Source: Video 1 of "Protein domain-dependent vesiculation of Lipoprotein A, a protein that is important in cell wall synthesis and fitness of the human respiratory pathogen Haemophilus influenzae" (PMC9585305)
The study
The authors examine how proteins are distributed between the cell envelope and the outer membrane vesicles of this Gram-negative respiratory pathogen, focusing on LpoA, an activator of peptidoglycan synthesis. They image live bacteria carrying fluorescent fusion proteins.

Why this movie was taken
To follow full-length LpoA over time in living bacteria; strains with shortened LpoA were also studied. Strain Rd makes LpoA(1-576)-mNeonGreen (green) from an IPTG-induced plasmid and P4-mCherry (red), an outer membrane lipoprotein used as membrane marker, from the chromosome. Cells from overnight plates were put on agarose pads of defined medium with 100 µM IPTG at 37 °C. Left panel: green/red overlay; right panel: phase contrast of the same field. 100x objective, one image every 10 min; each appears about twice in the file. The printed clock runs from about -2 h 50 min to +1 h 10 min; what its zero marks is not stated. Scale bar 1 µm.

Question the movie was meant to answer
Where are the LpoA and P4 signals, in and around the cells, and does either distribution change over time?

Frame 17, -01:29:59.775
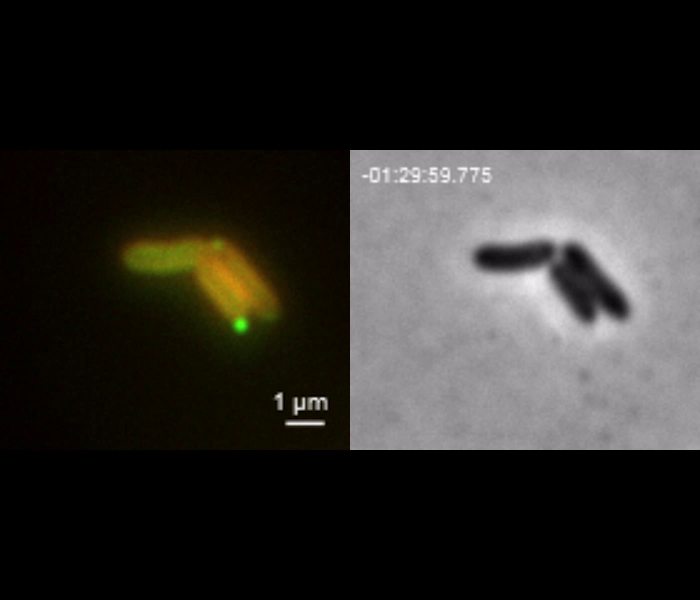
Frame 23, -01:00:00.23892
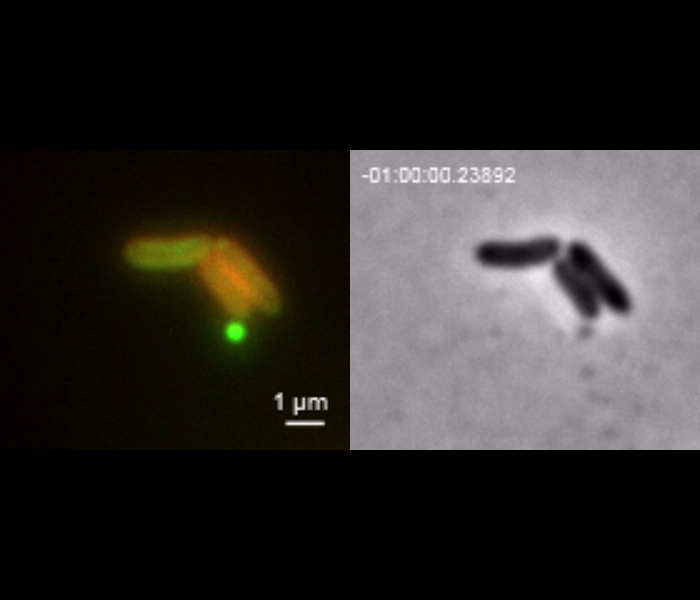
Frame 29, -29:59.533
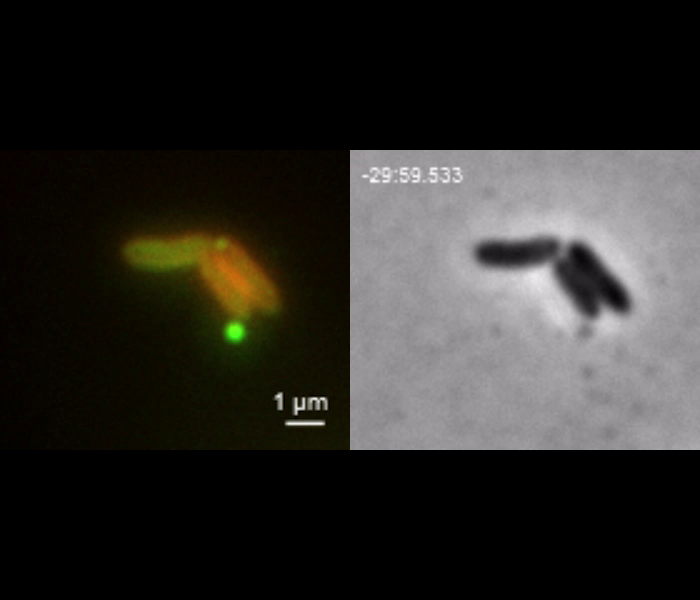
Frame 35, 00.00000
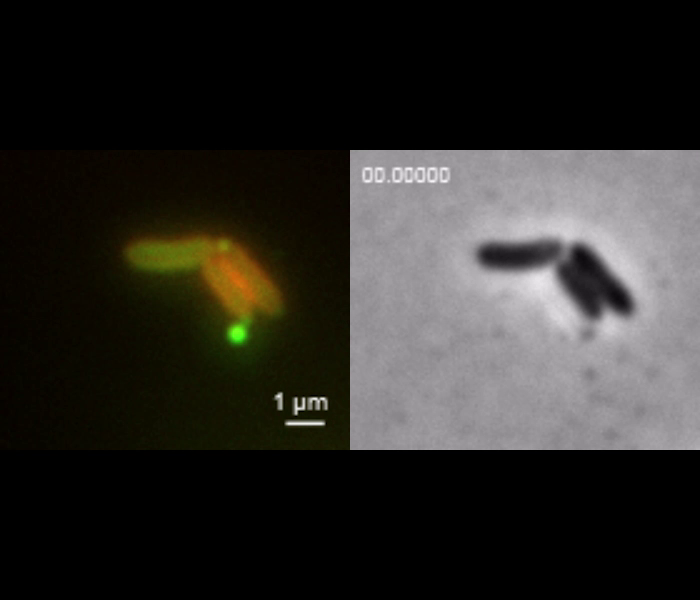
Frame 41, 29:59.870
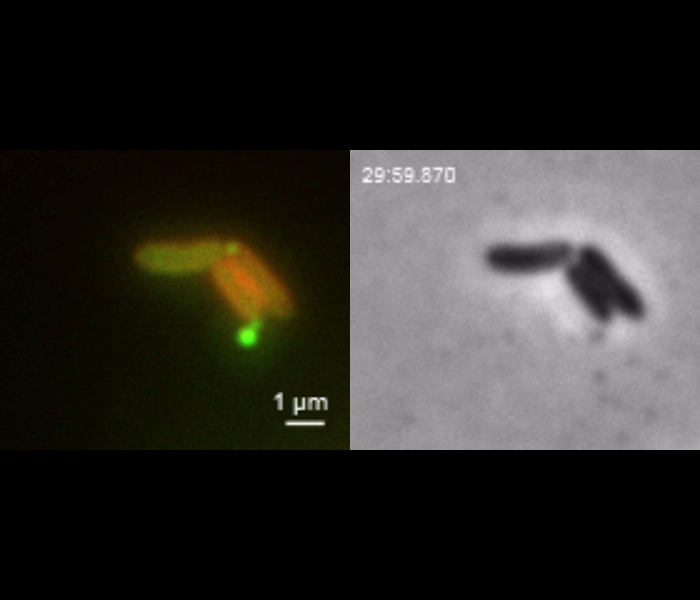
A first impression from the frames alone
Two outer membrane lipoproteins part ways: the body is strongly LpoA-rich and P4-poor. Seen: the body is intensely LpoA-positive and saturated in the display, while P4-mCherry stays over the cell envelopes and gives at most a weak spot at the body. Both proteins are outer membrane lipoproteins, so a simple random sample of the membrane should carry both in roughly the cell's ratio. Inference: cargo is selected or LpoA self-associates. LpoA's long periplasmic part might let it gather where the wall or its synthase partner does not hold it. Plasmid overexpression and the saturated display limit any estimate of the enrichment.

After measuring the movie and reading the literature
Bright LpoA body, only weak P4 signal
In one of one detached-looking body at a Haemophilus cell tip, one outer membrane protein (LpoA) becomes very bright and another (P4) only weakly visible, as the paper itself reports; the weak signal is near what so little membrane would give, so LpoA enrichment is shown but P4 exclusion is not.

Two limits come first. Only one body, in one movie, is resolved from the cells, and the decisive controls (single colours, swapped tags, unclipped channels) do not exist here. And the one test of "P4-poor" that could be run came out against it.

What is seen is clear. A green LpoA focus appears at a cell pole at frame 15, clips the display from frame 17 and stays bright to the end. P4 stays over the cell envelopes, with a weak separate red spot at the body from frame 23. Relative to the three cells, the body holds 6.3-9.1% of the green but 1.4-2.1% of the red, at least 4.0-4.8-fold enrichment of LpoA over P4 whatever the cell mask; fits that ignore clipped pixels give 5.8-6.8. Clipping cannot create this, as it lowers green. A second focus between the cells also becomes LpoA-bright, but it overlaps them and does not count as a second resolved case.

"P4-poor" per membrane area is undecided. The body is about 0.3 um across after an assumed blur correction. A sphere of 0.30-0.35 um with the cells' own P4 density would hold 1.1-1.9% of the red, close to what is measured. Bleed-through pulls the other way: at the second focus, red rises by about 0.085 for each unit of green, and rougher estimates run from 0.04 to 0.17. That could supply about half of the red spot, at the top of the range nearly all. The paper's separate P4 panel shows the spot, ruling out video colour mixing but not optical bleed.

The cause is untested. A lumen filled with periplasm-facing or cleaved mNeonGreen would alone give about 2.0-3.3-fold, not far below the lowest measured value. Overexpression is another driver, conceded by the authors, with extra LpoA raising vesiculation about 12.7-fold. For a protein-specific route, vesicles carrying full-length LpoA are bright, residues 1-471 weaker, shorter forms near background.

The paper already reports the finding. Fig. 6A is the same field; the text says P4 was not seen to the same extent as LpoA in the vesicles and suggests C-terminus-dependent selection. Unequal packaging of lipoproteins is known in Bacteroides. What remains new is a lower bound on the ratio and the caution that small membrane area may explain the faint P4.

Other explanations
(1) Lumen versus membrane geometry, about 30% as main contributor: periplasm-facing or cleaved mNeonGreen scales with volume, P4 with surface. Calculated ratio 2.0-3.3 for 0.30-0.40 um bodies with an assumed 20-25 nm periplasm, up to 3.8 at 0.45 um: close to the lowest measured 4.0, short of the fitted 5.8-6.8. Against: short fusions, as free or freer, hardly load vesicles. (2) Overexpression rather than sorting, about 50% as contributor: IPTG plasmid; the authors state overexpressed proteins enrich in vesicles and untagged LpoA overexpression raised vesiculation about 12.7-fold. (3) Weak red spot partly or wholly bleed-through: at least partly about 60%, wholly about 20%. The separate P4 panel of Fig. 6A rules out video colour mixing, not optical bleed. Against 'wholly': red stays 57-68 while fitted green falls 336 to 244. (4) Saturation faking the difference, below 5%: clipping lowers the enrichment. (5) mCherry maturation or bleaching lag, about 10%, untested; pair red falls only 104 to 94 from frame 13 to 49.

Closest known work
Nearest: PMC9585305 (source, opened): same movie, same statement, same selection hypothesis; what is left here is only a ratio lower bound and the area/bleed-through caution. PMC6222051 (opened at passages): Bacteroides lipoproteins enriched in vesicles while lipoprotein BT_2844 is retained, by blot and proteomics; same principle, other organism and method. PMC8386018 (opened at passages): E. coli nlpI/mlaE mutants form vesicles at a plasmolysed cell tip; similar site, no LpoA. PMC6123736 and PMC8284480 (abstracts only): overexpressed proteins enriched in vesicles; differential packaging in E. coli.

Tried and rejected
Saturation as the cause: rejected, it biases the other way. Cell-mask choice: varied over five sizes, enrichment stays 4.0-4.8. Upper focus by local search jumped between cells before frame 35; replaced by local registration, which at frames 13-17 is still imperfect because the cells moved. Red/green increments as an exact bleed-through coefficient: rejected, range 0.04-0.17. Gaussian red fits at frames 13-21 locked onto the pole, discarded. Supplement image view failed.

